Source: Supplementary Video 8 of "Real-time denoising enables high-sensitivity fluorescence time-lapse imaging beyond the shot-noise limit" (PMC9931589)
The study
The authors develop DeepCAD-RT, a self-supervised deep-learning program meant to reduce photon shot noise in fluorescence recordings, and test it on two-photon data from mice, zebrafish larvae and flies.

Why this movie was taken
It applies the method to volumetric imaging of immune cells at low laser power (below 30 mW). The brain of an awake, head-fixed wild-type mouse (C57BL/6J) is imaged after acute injury caused by craniotomy. Green: neutrophils, surface-labelled with an injected fluorescent Ly-6G/Ly-6C antibody. Magenta: blood vessels, stained with WGA dye; this channel was averaged over several frames, so it does not show change over time. Volume 150 × 150 × 30 µm, 15 planes, 2 volumes per second, session about 20 min. After an opening title, a 3D rendering shows raw data (left) and the same data processed with DeepCAD-RT (right). Axes in µm; scale bar 20 µm; clock at lower right, apparently min:s. Changes of viewpoint belong to the animation.

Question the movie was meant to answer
What can be seen of neutrophil positions, shapes and movements in the volume over time, and how do the raw and processed versions compare?

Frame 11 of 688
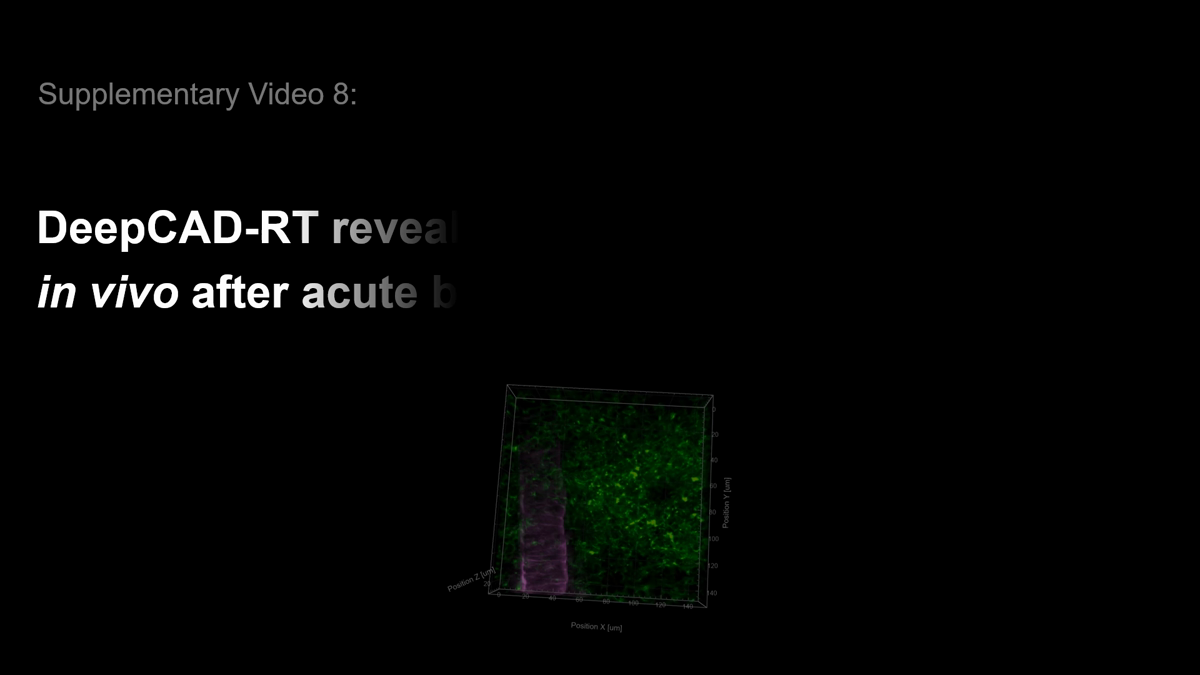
The system is the innate immune response to injury in the brain of an awake mouse. Neutrophils normally circulate in blood, and healthy brain tissue contains very few. After damage such as a craniotomy, work in other tissues and injuries shows that stressed cells and resident immune cells release danger signals and chemokines. The endothelium then displays adhesion molecules, and neutrophils roll, arrest, cross the wall (mostly of venules) and crawl by extending an actin-rich front and retracting a rear. The antibody marks their surface Ly-6G/Ly-6C, so it should outline cell shape, although Ly-6C also occurs on some monocytes. WGA binds sugars of the vessel lining and gives a fixed map of the vessel. The experiment asks whether low-light imaging can follow these fast shape changes and migrations.

In this preview, one broad, straight vessel, roughly 35–40 µm across, runs along one side with its wall outlined by WGA; its width would suit a venule, but flow is not shown. Antibody signal is scattered mostly beside the vessel as many small spots, consistent with neutrophils already outside it. Individual cell bodies cannot be separated from speckle at this scale, and without a clock or a second time point, nothing can yet be said about movement.

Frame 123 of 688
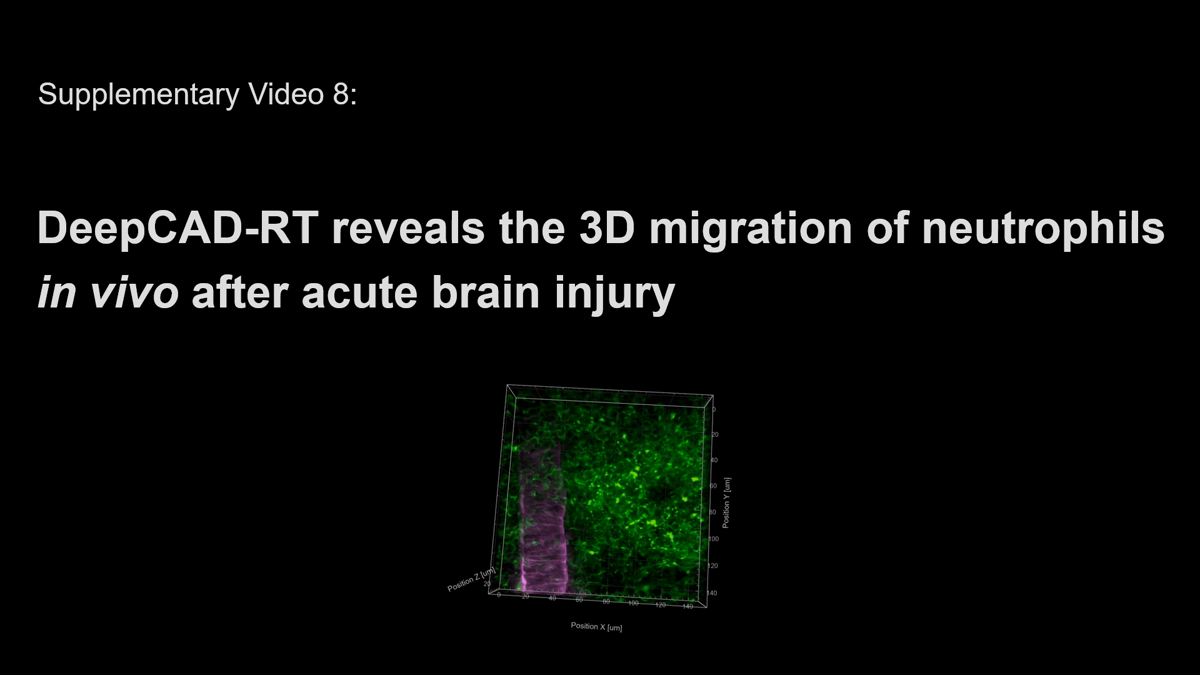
The neutrophils show no movement or shape change here: the same antibody-bright spots keep their places while the preview fades in and then dims, so the brightness change says nothing about Ly-6G/Ly-6C.

At full brightness, the label beside the vessel forms compact bright spots within a dimmer, net-like pattern. Most spots are only about 2–5 µm across, whereas a mouse neutrophil is typically 7–10 µm, so my earlier reading of them as neutrophils outside the vessel was too confident. They could be parts of cells, shed membrane or antibody taken up by resident macrophages, and the net may be thin cell edges or nonspecific binding. Some label also overlaps the vessel, but from this one viewpoint it could lie inside, on or above the wall. Migration is so far only the title's claim.

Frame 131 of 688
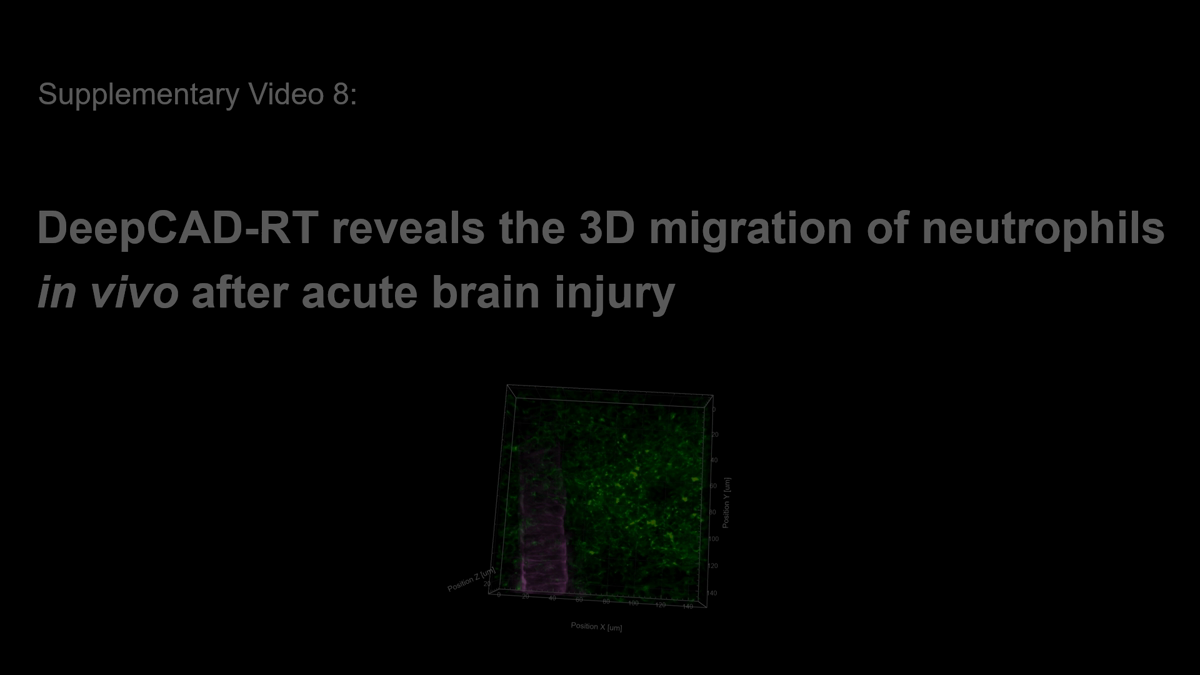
The neutrophils and the vessel show no biological change here. The Ly-6G/Ly-6C spots keep their places and relative brightness while label, WGA and title text all dim together, so this is a fade-out and not antibody loss, bleaching or cells leaving.

One stable feature is worth carrying forward: a gap in the label about 15–20 µm across, in the tissue away from the vessel. Something there probably excludes the antibody, perhaps a large cell body or a vessel the WGA does not show, but a still preview cannot decide between them. Whether any spot belongs to a crawling neutrophil still has to be tested in the timed recording, by whether it moves or changes shape while the vessel stays fixed.

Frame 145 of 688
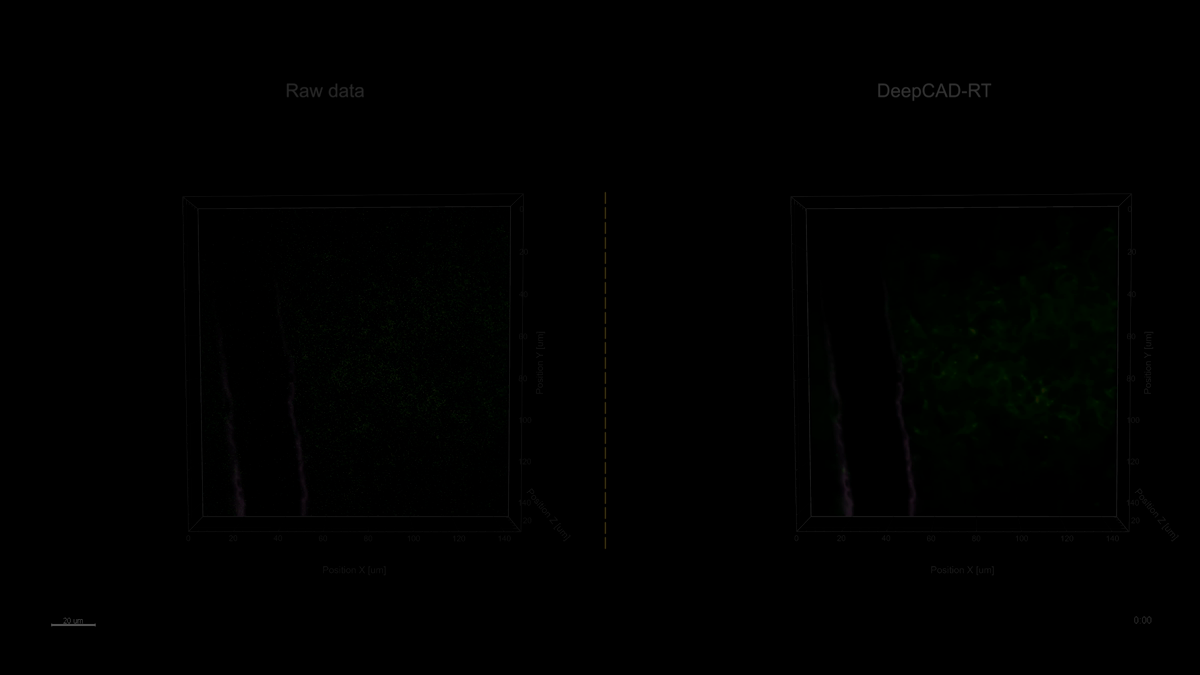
The timed recording opens at 0:00 with Ly-6G/Ly-6C label concentrated in the tissue beside the vessel. WGA now traces two walls about 30 µm apart, slightly narrower than my earlier estimate, with almost no label in the lumen between them. This suggests few neutrophils are held inside this stretch and little free antibody remains in the plasma, though fast-flowing cells could be missed and faint signal may be lost in this fade-in. The label overlapping the vessel in the preview therefore probably lay above or below it, or on its wall.

Outside, the raw data give only scattered points, while the processed volume joins them into irregular, touching patches roughly 5–15 µm across. That size fits neutrophils, perhaps crowded or spread, but edges between neighbours are unclear. Antibody that leaked through injured vessels and bound tissue remains possible. A single time point shows no migration.

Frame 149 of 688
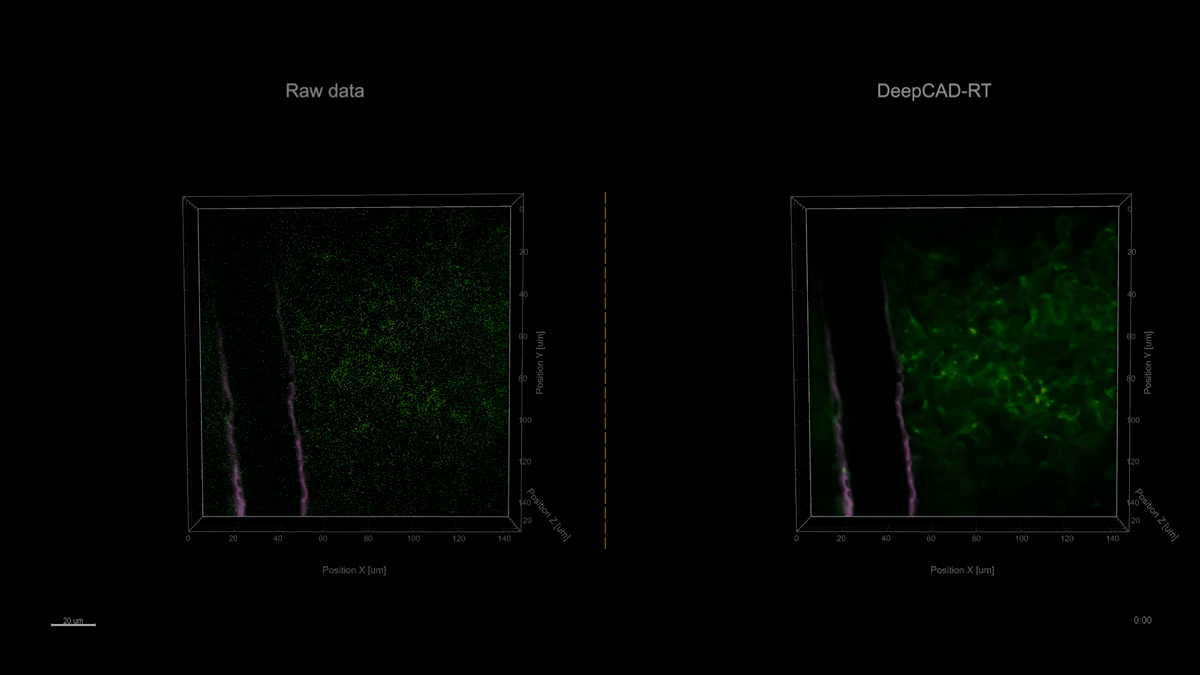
The neutrophils have not visibly moved: the clock still reads 0:00, and the label and vessel brighten together in place as the view fades in. What improves is the evidence for cells. In the processed volume, much of the Ly-6G/Ly-6C label forms thin, closed or partly closed rims around dark centres, many about 5–10 µm across, with several close to the vessel wall. An antibody held on the plasma membrane of a neutrophil would give this pattern, so the touching patches I described at the last frame were probably partly rims filled in by the brightening.

Rims alone do not prove identity. Antibody lying between unlabelled tissue cells would also outline dark centres. The small bright spots, often on the rims, could be membrane folds or clustered antibody; their different tint comes with high brightness and is not evidence of autofluorescence. The raw data show only a scatter of points here, so the rims rest on the processed version.

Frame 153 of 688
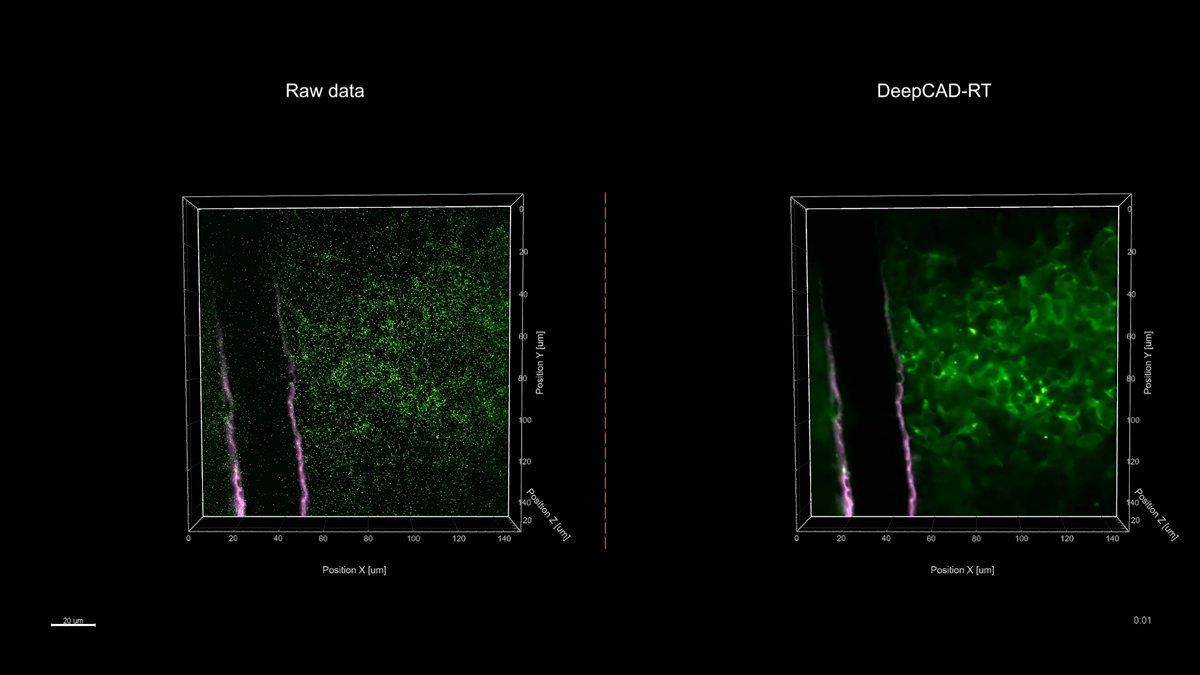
The labelled cells show no crawling or shape change as the clock passes from 0:00 to 0:01: rims, bright spots and gaps keep their places while the fade-in finishes. That is expected even if they are active, because neutrophils in other tissues typically crawl about 5–15 µm per minute, or 0.1–0.25 µm in a second, too little to see here.

At full brightness, the lumen between the WGA-marked walls still lacks label in the processed volume, so the fade-in was not hiding an obvious held cell. Fast-flowing cells could still be missed. Small rims of Ly-6G/Ly-6C label lie against the wall facing the labelled tissue, and one bright spot sits on the opposite wall. These could be neutrophils crossing or lingering around the vessel, but only displacement would show that. The raw data share the broad distribution, with denser points in the same tissue, but do not resolve the rims.

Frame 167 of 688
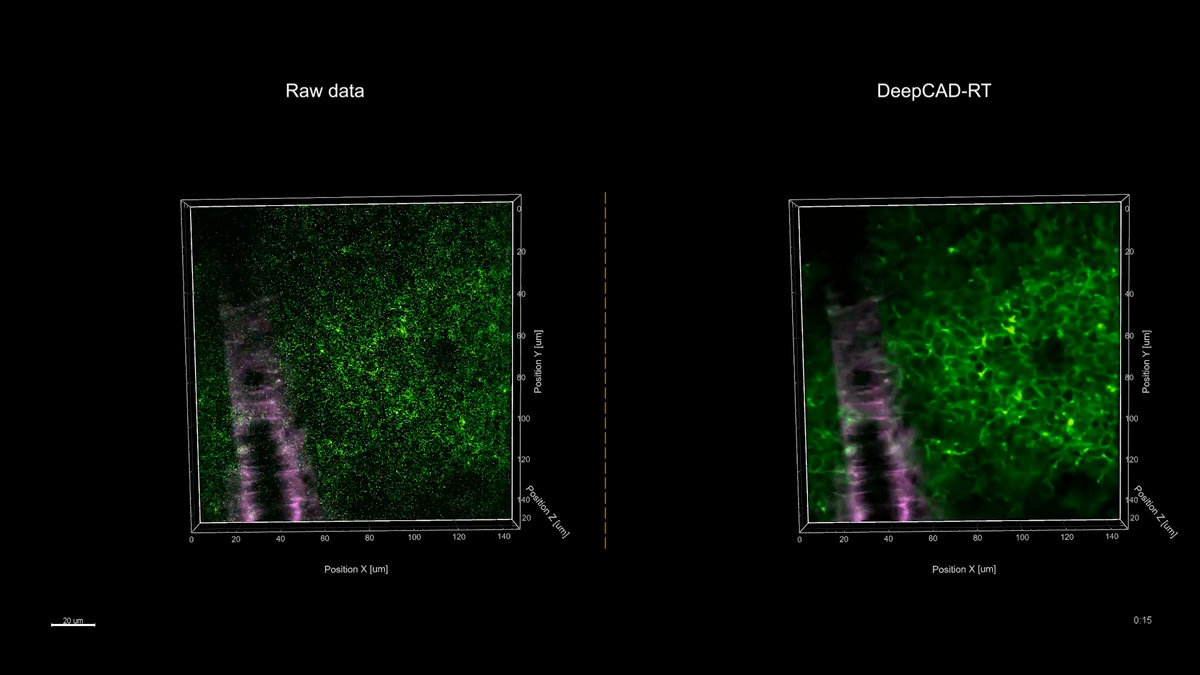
Neutrophil migration cannot be read from this interval, because the vessel shows that the depth being viewed has changed. The WGA map is fixed in time, yet its two separate walls give way to a surface spanning the lumen. The view has probably cut through to the vessel's roof or floor, which is reached first where the vessel slopes in depth. The changed Ly-6G/Ly-6C pattern is therefore mostly a different layer of cells; at typical crawling speeds, 14 seconds would allow only about 1–4 µm.

In this layer, the processed volume shows many closed rims, about 5–10 µm across and sharing edges like a honeycomb. Crowded neutrophils could produce this, but so could antibody lying between unlabelled cells. The unlabelled gap of roughly 12–15 µm, probably the one in the preview, persists through several depths without a WGA rim, suggesting a large cell or unstained vessel. Small patches of label lie along the vessel edge, but crossing is not shown. The raw data show the gap faintly, without clear rims.

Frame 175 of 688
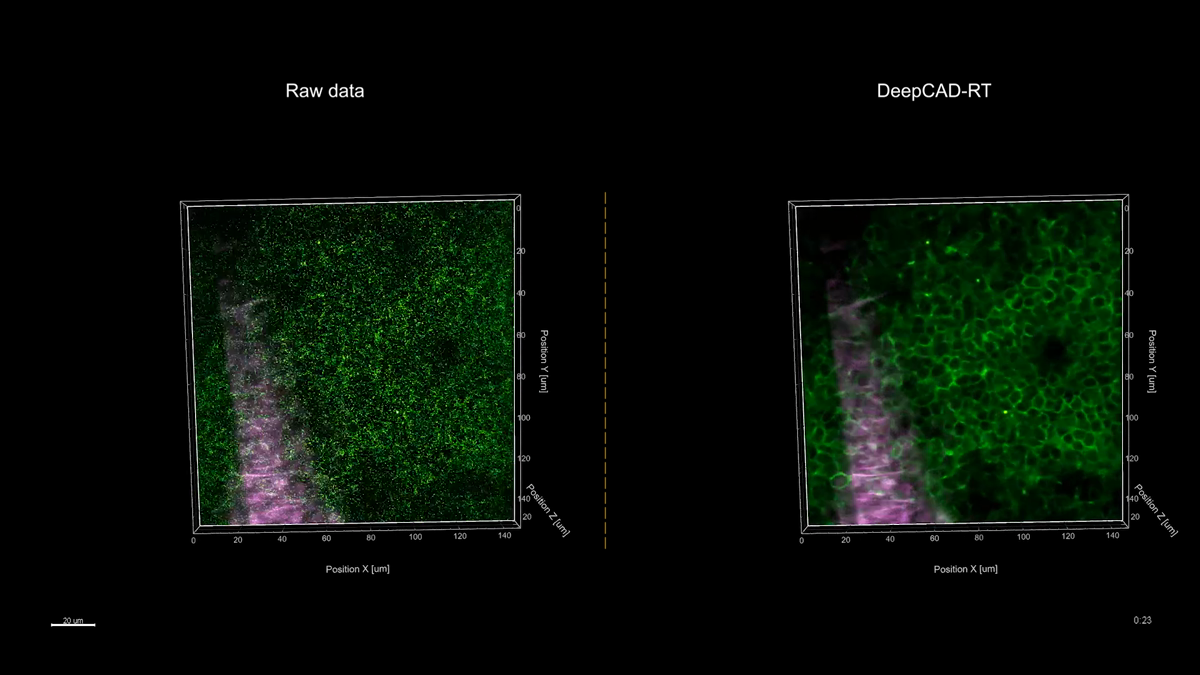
The labelled cells do not visibly crawl over these 8 seconds. The Ly-6G/Ly-6C pattern holds still for about 2 seconds, then is replaced everywhere at once, together with the time-fixed WGA map, so the view is stepping into new layers.

As the lumen gives way entirely to wall, the bright irregular patches fall away and the processed volume shows an even mosaic of closed, rounded to polygonal rims, mostly 5–8 µm across. These could be tightly packed, rounded neutrophils; migrating ones are usually elongated. Antibody between tightly apposed meningeal or astrocyte cells would also form such a mosaic. One closed oval rim abuts the vessel edge and others crowd the opposite flank, suitable for perivascular neutrophils.

Crosswise WGA bands might mark wrapping mural cells, which would favour an arteriole over my venule suggestion, but tissue motion could also produce bands. The gap stays in register through these layers, slightly favouring an unstained vertical vessel. The raw data still lack clear rims.

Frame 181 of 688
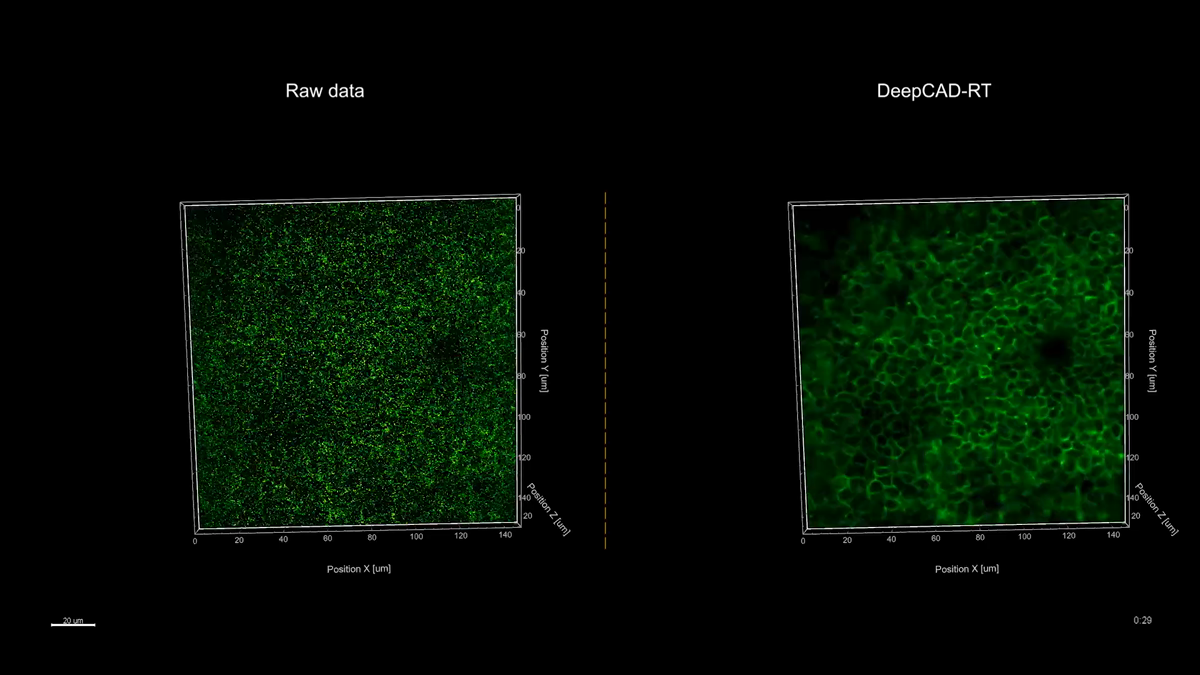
The labelled layer now proves to be a nearly continuous sheet extending across the vessel's position, rather than a group of cells only beside it. The fixed WGA map vanishes within about 2 seconds, so the view has probably passed the vessel's outer surface. There the processed volume shows touching Ly-6G/Ly-6C rims, mostly 5–8 µm across, which fits the preview's overlap lying above or below the vessel.

Neutrophils gathered in the injured meninges could form such a sheet, but so could antibody between unlabelled cells, possibly including red cells from surgical bleeding. An oval rim that abutted the vessel remains in place into the next layers, so it spans depth and does not visibly crawl. By 0:29 many rims are broken or blurred; the depth change, not loss of membrane label, probably explains this.

The unlabelled gap persists, still without WGA, so its identity remains open. The raw data retain the gap and, at most, hints of rims.

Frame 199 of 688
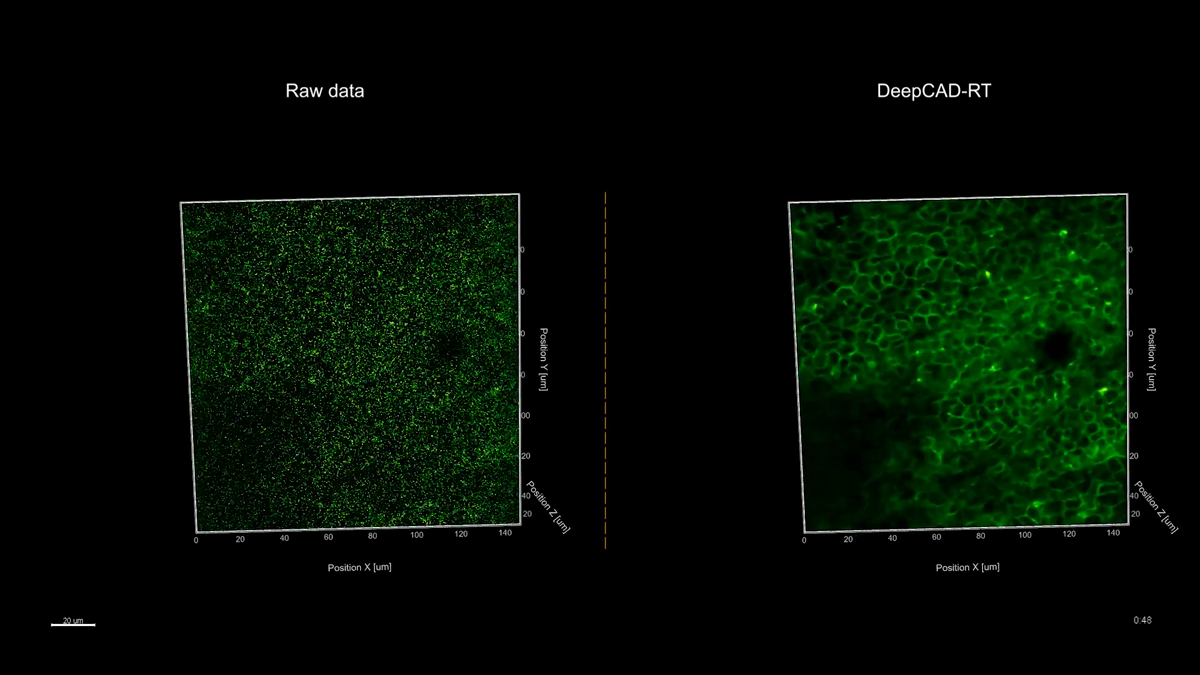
The labelled cells still show no clear crawling. Ly-6G/Ly-6C patterns change in steps, with almost still pauses of 2–3 seconds between them, so the view is probably passing through further layers. The broken rims at 0:29 become crisp, closed outlines within 4 seconds, much faster than neutrophils could rebuild their borders, supporting my depth explanation. One round cell profile about 10 µm across keeps its place from 0:33 to 0:38.

From 0:42 the sheet gives way at one corner to an unlabelled area, which reaches about 60 µm across by 0:46 and then holds. Cells would have to retreat many micrometres per second to clear it, so this is probably a tilted or curved edge of the labelled layer. The raw data show the same emptier area, so denoising did not create it. Beside it, streaky label separates patches of rims; it could be elongated cells, meningeal fibres or rims cut obliquely. The small gap, about 15 µm wide, persists, consistent with a structure spanning depth.

